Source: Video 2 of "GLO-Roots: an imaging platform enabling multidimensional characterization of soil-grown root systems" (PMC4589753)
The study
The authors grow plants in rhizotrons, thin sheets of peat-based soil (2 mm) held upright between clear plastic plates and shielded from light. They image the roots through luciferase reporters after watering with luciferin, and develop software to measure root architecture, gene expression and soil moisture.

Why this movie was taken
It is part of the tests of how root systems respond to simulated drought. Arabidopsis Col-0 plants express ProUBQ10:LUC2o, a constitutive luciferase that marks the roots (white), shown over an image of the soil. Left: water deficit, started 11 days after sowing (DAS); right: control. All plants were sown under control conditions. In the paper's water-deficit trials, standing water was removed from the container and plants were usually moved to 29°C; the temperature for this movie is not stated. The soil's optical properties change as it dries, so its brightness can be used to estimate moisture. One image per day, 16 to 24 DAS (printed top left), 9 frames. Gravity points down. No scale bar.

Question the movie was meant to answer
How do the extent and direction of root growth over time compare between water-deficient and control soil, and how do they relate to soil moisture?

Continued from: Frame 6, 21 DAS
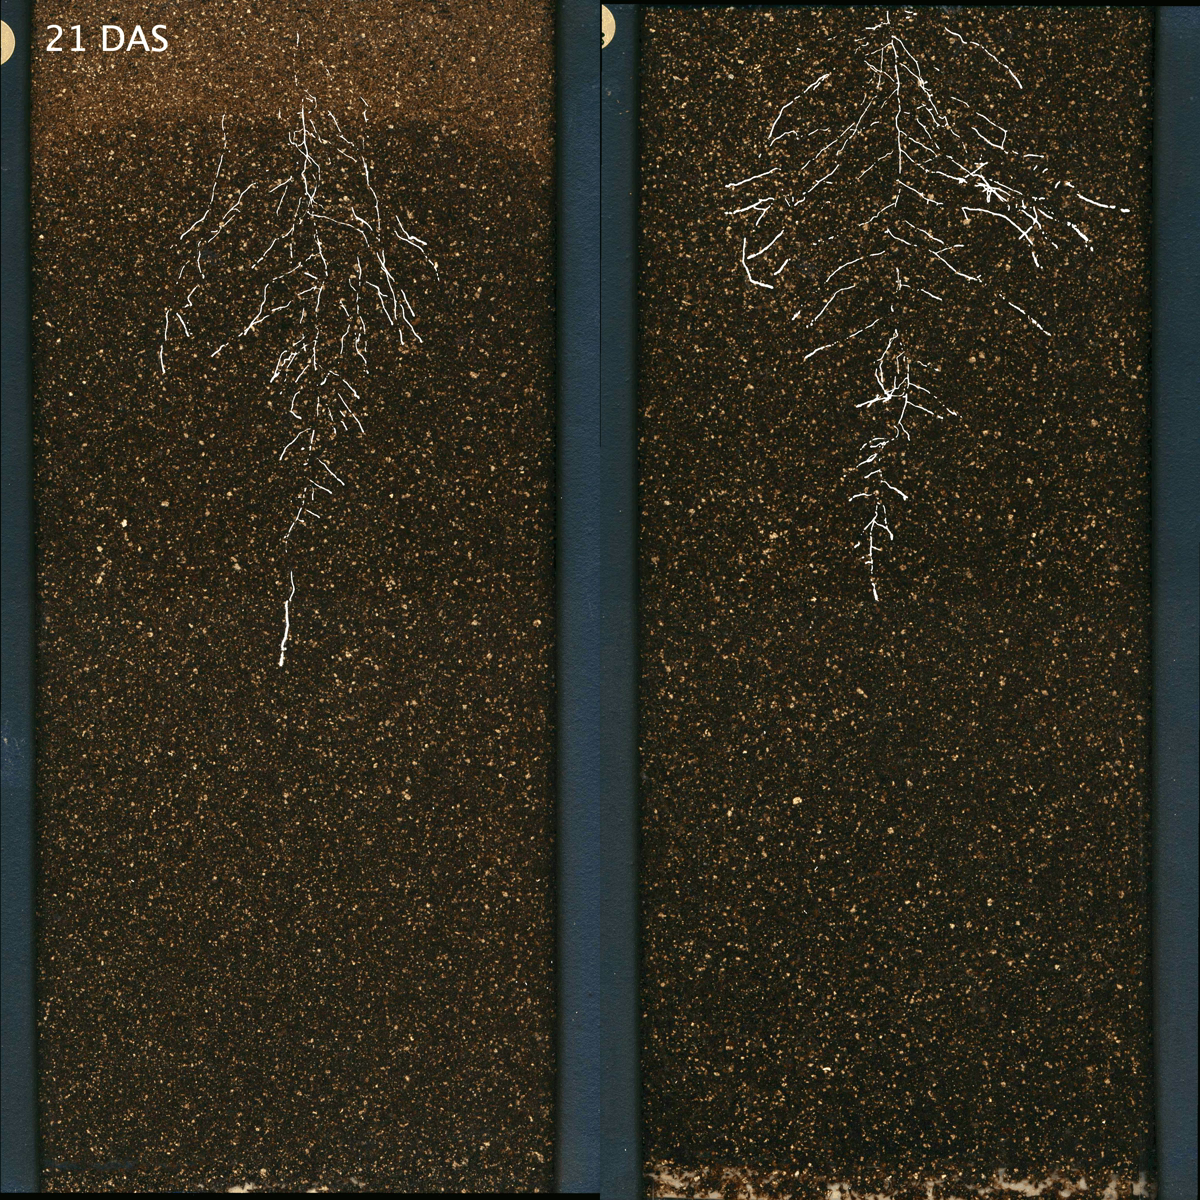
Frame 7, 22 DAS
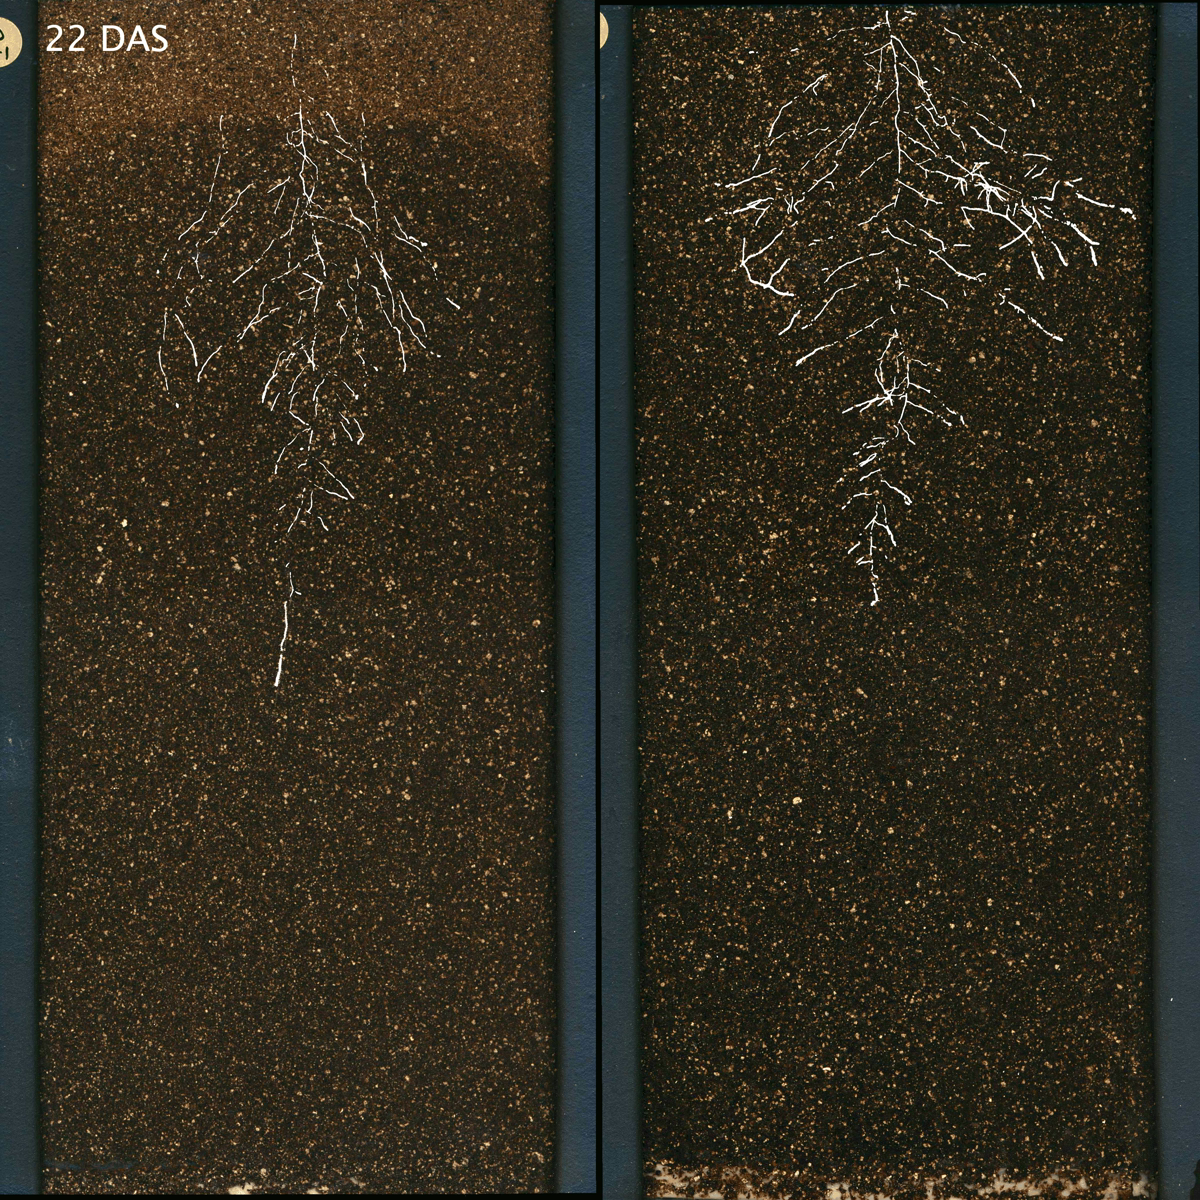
The water-deficient plant continues to deepen its root system, but its clearly lit primary tip advances only about half as far as the day before. The control tip barely moves; it bends sharply sideways above a soil particle, so a local obstacle may now be contributing to its slow growth. A short lateral now appears on the deficit primary behind its long unbranched end, showing that branching follows the tip downward. Its outer laterals lengthen mainly downward, although one outer tip still runs obliquely away from the plant.

The control plant spends more of its growth on upper and middle laterals, and short higher-order branches multiply in one patch on its wider side. Laterals keep extending outward, but several tips there now descend steeply, so the contrast is more one of spread than of exclusively shallow versus steep growth. The lateral that had turned back toward the plant still runs nearly horizontally and dips only slightly, so any gravity response has not yet restored its former steep course.

The dry front scarcely moves beneath the plant. Within it, reporter signal reappears along the primary root, so fading there was probably reduced light detection or luciferin supply rather than tissue death. The upper laterals in the dry band stay dark, so the same cannot be said of them. A living connection through the primary is expected, since the growing tips depend on sugar from the shoot.

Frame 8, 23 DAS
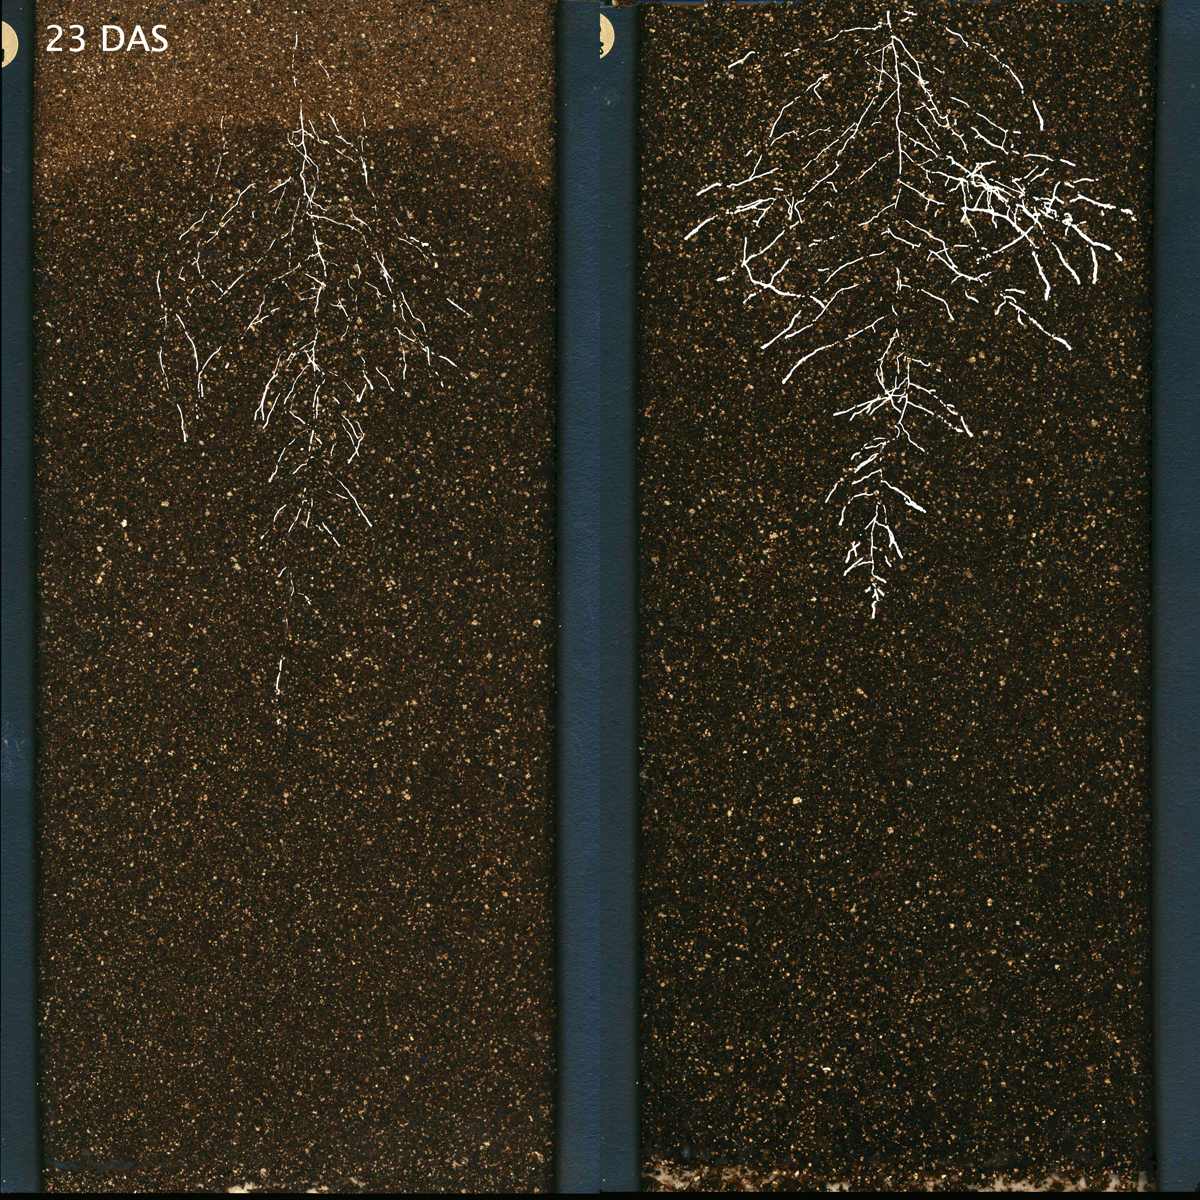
The water-deficient plant's primary root is probably still elongating, although its reporter signal is failing. Separate lit spots now extend below the last continuous segment, in line with the root and where none lay the day before. If the deepest marks the tip, it has advanced by about 3% of the soil column, close to its usual daily gain. The signal behind it thins or breaks up, even below the dry band. Lower cellular energy, poorer luciferin delivery or a dimmer exposure could each explain that, so the dimming is not evidence of a growth stall. One outer lateral still descends steeply, its opposite number extends obliquely, and short laterals lower down lengthen.

The control plant shows its largest daily rise in detectable root length, about a third, with growth on many fronts. Laterals on the less crowded side push farther out while bending down, middle laterals lengthen obliquely, and branches multiply in the crowded patch. Small new laterals appear just behind the primary tip, which has grown past its sideways bend and turned down again with its biggest advance in several days. Existing control roots also look thicker, so part of the rise is probably stronger detection rather than growth.

The dry front hardly moves beneath the plant and sinks a little more at the edges, so a sudden advance of visibly dry soil does not explain the deficit plant's weaker signal.

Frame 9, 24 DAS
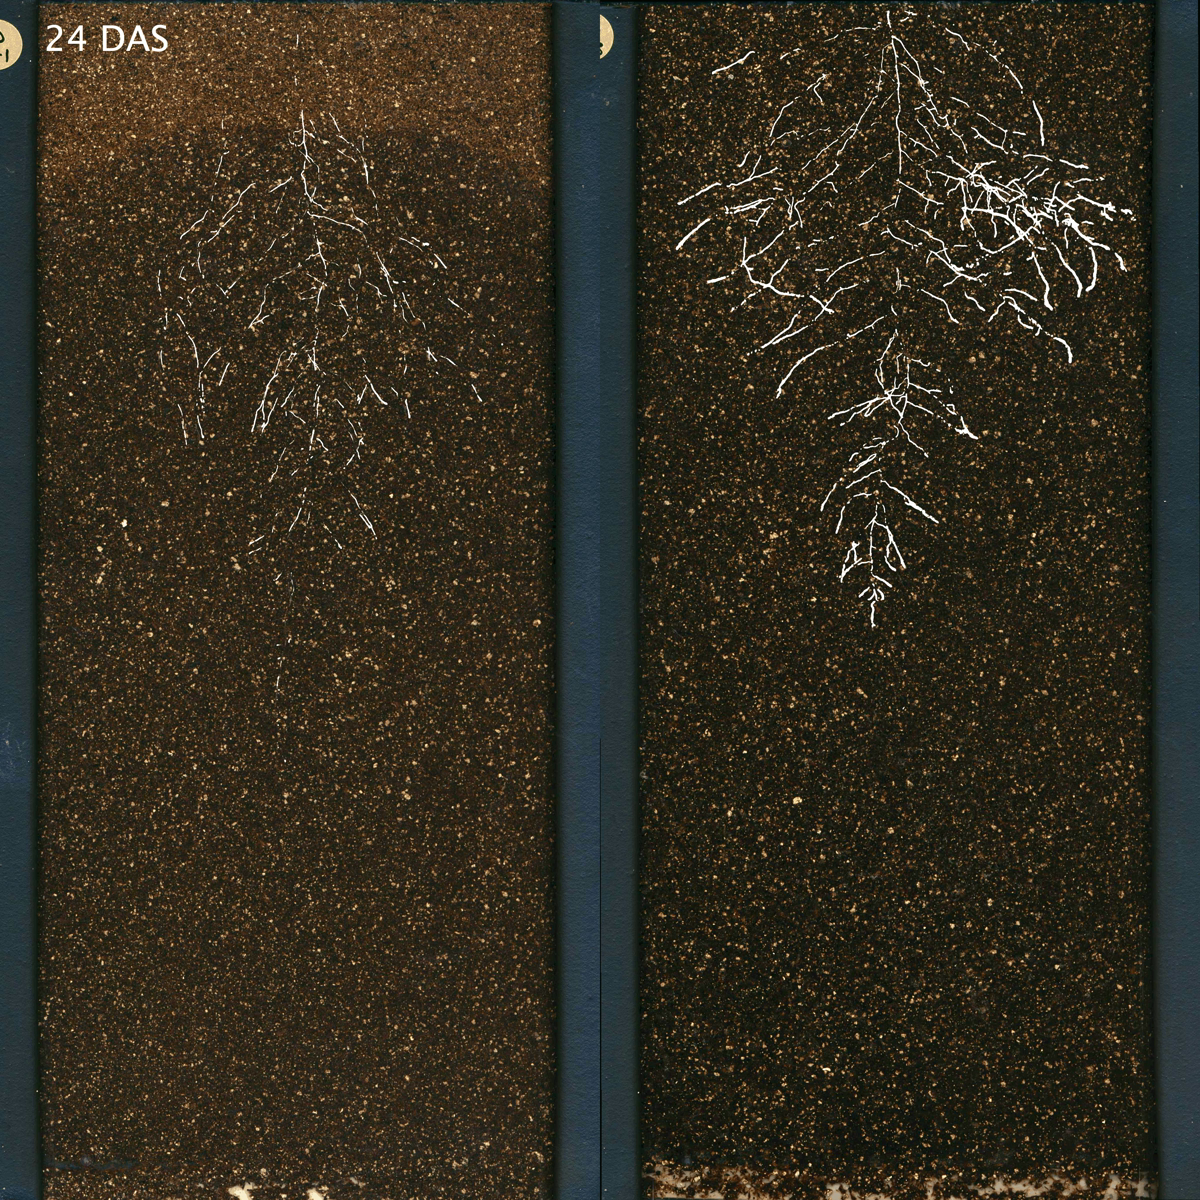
The water-deficient plant's primary root is probably still growing downward, but it can now be followed only as a faint broken trail. Newly lit spots line up below the previous day's deepest spot, placing the tip another 3% or so of the soil column deeper, again close to its usual daily gain. Reporter signal meanwhile falls across the plant, including the formerly bright end of the primary and the part inside the dry band. Low ATP or poor luciferin delivery could cause the dimming without stopping elongation. Some laterals grow visibly too: one outer lateral turns more steeply down as it lengthens, and a neighbour nearer the middle also descends.

The control's outer laterals keep advancing on both sides, several curving downward. Gravity response probably strengthens as they age: Arabidopsis laterals typically hold an angle for a time, then bend down again [PMC5979548]. Its primary gains slightly, with short laterals lengthening behind the tip.

The dry front is almost stationary beneath the plant. Over the series, the deficit plant built a narrower, steeper system that went deeper than this control, while the control built a wider, denser one. The control's primary was nearly stalled for days, however, and one plant each cannot show that moisture caused the difference.

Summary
Each Arabidopsis root system grows through a gravity-following primary tip and laterals that balance gravity response against outward growth. At 16 DAS the two plants had similar depth and spread. The control primary surged to 17 DAS, then nearly stalled. Its laterals kept extending outward and rebranching to 24 DAS, many outer tips curving downward with age. The deficit primary advanced at about 3 to 4% of the soil column per day with one slower day (21 to 22 DAS), overtook the control by 20 DAS and probably continued to 24 DAS, last seen as a faint trail of spots. Its laterals mostly descended, some obliquely, making a narrower system. Visible drying began at the deficit surface and deepened steadily to 21 DAS, then almost stopped beneath the plant while creeping lower at the edges, leaving most tips in darker soil. Control soil stayed dark. By 24 DAS ProUBQ10:LUC2o signal was weak and broken across much of the deficit system, while the control remained bright. Weaker metabolism, poor luciferin delivery or both could explain this, so late deficit growth is underestimated.

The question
Partly answered. The clearest contrast is direction: each day, new lateral growth averaged about 25 to 33° from vertical under deficit and 46 to 58° in this control. The control also ended about 1.4 times as wide, with far more detectable root. Steepness was not exclusive to deficit: control tips also bent down, and in the study's other control plant (Video 1) new lateral growth steepened from about 45° to 30° between 16 and 21 DAS. Nor can the deeper deficit primary be credited to deficit. It passed a nearly stalled control, whereas the Video 1 primary grew faster and, at the same image scale, lay deeper at 21 DAS than the deficit root at 24 DAS. Most deficit tips grew below the dry front, but steep laterals were already present at 16 DAS, when visible drying was confined to the surface. Steepening therefore did not require visibly dry soil around the tips. One plant per treatment, unknown temperature and late signal loss prevent attributing the difference to moisture or measuring final total growth.

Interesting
The control primary slows sharply after 17 DAS, and laterals come to crowd its tip by 24 DAS. Its meristem may be losing activity, sugar may be diverted to laterals, or wet soil may be low in oxygen. It bends sideways above a particle at 22 DAS and then grows on down, so obstruction may contribute, though only late. The Video 1 control does not stall, so wet soil alone is not a sufficient cause. Replicates with oxygen sensors and a cell-division reporter would help separate these.

Control laterals proliferate densely in one upper-side patch at 22 to 24 DAS, far more than on the opposite side. Short side branches on upper laterals also appear on both sides of the Video 1 control by 21 DAS, so rebranching itself is probably normal development. Only the asymmetry needs a local cause such as a nutrient pocket, an obstacle or chance. Placed nutrient patches and soil sampling could test it.

The deficit primary dims strongly far below the dry front at 23 to 24 DAS, yet newly lit spots keep appearing below it at its usual daily spacing. Elongation and reporter brightness seem to have come apart: ATP may be falling, or luciferin may not be reaching the root. Fading alone cannot show death, since signal along the primary in the dry band had earlier returned. Rewatering with luciferin, a luciferin-independent fluorescent reporter and viability staining would distinguish these.

